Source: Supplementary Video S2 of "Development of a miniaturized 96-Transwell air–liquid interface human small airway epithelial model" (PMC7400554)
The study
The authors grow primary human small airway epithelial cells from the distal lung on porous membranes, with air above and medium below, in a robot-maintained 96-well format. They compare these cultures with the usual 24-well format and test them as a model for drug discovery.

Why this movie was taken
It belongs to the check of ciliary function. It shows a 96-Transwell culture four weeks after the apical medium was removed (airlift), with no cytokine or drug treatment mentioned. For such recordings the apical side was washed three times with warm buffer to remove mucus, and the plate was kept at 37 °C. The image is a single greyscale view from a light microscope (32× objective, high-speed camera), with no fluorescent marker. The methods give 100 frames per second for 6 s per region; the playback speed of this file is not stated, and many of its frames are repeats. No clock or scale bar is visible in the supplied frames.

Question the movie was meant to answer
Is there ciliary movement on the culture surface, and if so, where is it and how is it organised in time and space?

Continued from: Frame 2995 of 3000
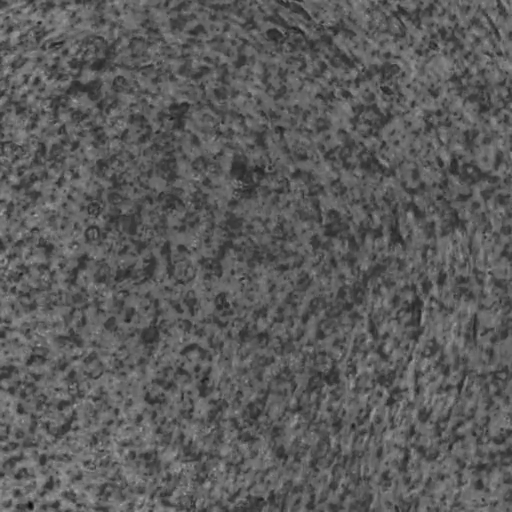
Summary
The epithelium's cilia beat throughout and drive a counterclockwise swirl over a fixed sheet. Fixed spots brighten and darken rhythmically, about once every 14 file frames, and this rhythm does not change. Stroke direction probably turns gradually from cell to cell, and the fluid blends the pushes. Times are frame numbers, because playback speed is unknown.

By frame 379, loose material was rising along one flank, crossing and descending the other. A bulky mass, probably mucus with shed cells, then moved slowly around the base and slipped below the view by about 770. A dense mass entered by 931, climbed the fast flank and left by 1609. A ragged aggregate, probably the bulky mass returning, entered by 1231, was level by 1711, upright by about 2300, descending by 2809 and gone by 2995. It turned on itself as fast as it circled the centre. Speed rose with distance from the centre. The outer ascending stream sped up by about half until roughly 2000, then eased slightly, while landmarks stayed put.

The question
Yes, there is ciliary movement. In space, rhythmic sites are detected over about a fifth of the field, densest around the swirl centre and toward the descending and basal sides. Few are detected on the outer ascending flank, where passing material masks the surface. Directions could be read only from transported material: every body followed for long moved counterclockwise about one centre. In time, most sites share nearly the same rate throughout. Their phases agree only over about 2% of the field width, so beating at a common rate is seen but synchrony across the field is not. The flicker rate cannot be turned into beats per second: file timing is unknown, sampling every fifth frame could disguise a faster rhythm, and one stroke may flicker twice. Reversible dynein inhibition should stop both flicker and swirl if cilia drive both, and would exclude convection.

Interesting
1. The swirl turns almost like a rigid body, as reported for bronchial mucus (PMC5799192). At equal distance from the centre, both flanks begin at similar speed, so the apparently slow descending flank is mainly nearer the centre. The base is slower than distance predicts. I am confident of this asymmetry, not its cause. Bead tracking at known heights, followed by staining of cilia and basal feet, would test it.

2. The ascending stream and base speed up without a change in flicker rhythm, so higher beat frequency is an unlikely cause. Larger strokes, thinner mucus or material riding higher are guesses. Beads held at one focal height, with stroke amplitude measured beneath, would separate them.

3. The ragged aggregate turns about half a revolution with little lasting stretch. After some early realignment, its angle to its path stays nearly constant, as expected when fluid and load rotate together. Composition and softness are guesses. Mucin and DNA staining, focal stacks and a mucolytic such as DTT would help.

4. Bulky loads and flow-aligned strands remain despite the three washes described in the methods. Continuing secretion, cell shedding or incomplete washing could supply them. Repeated washes with timed imaging, viability dyes and MUC5AC/MUC5B staining could separate these sources.

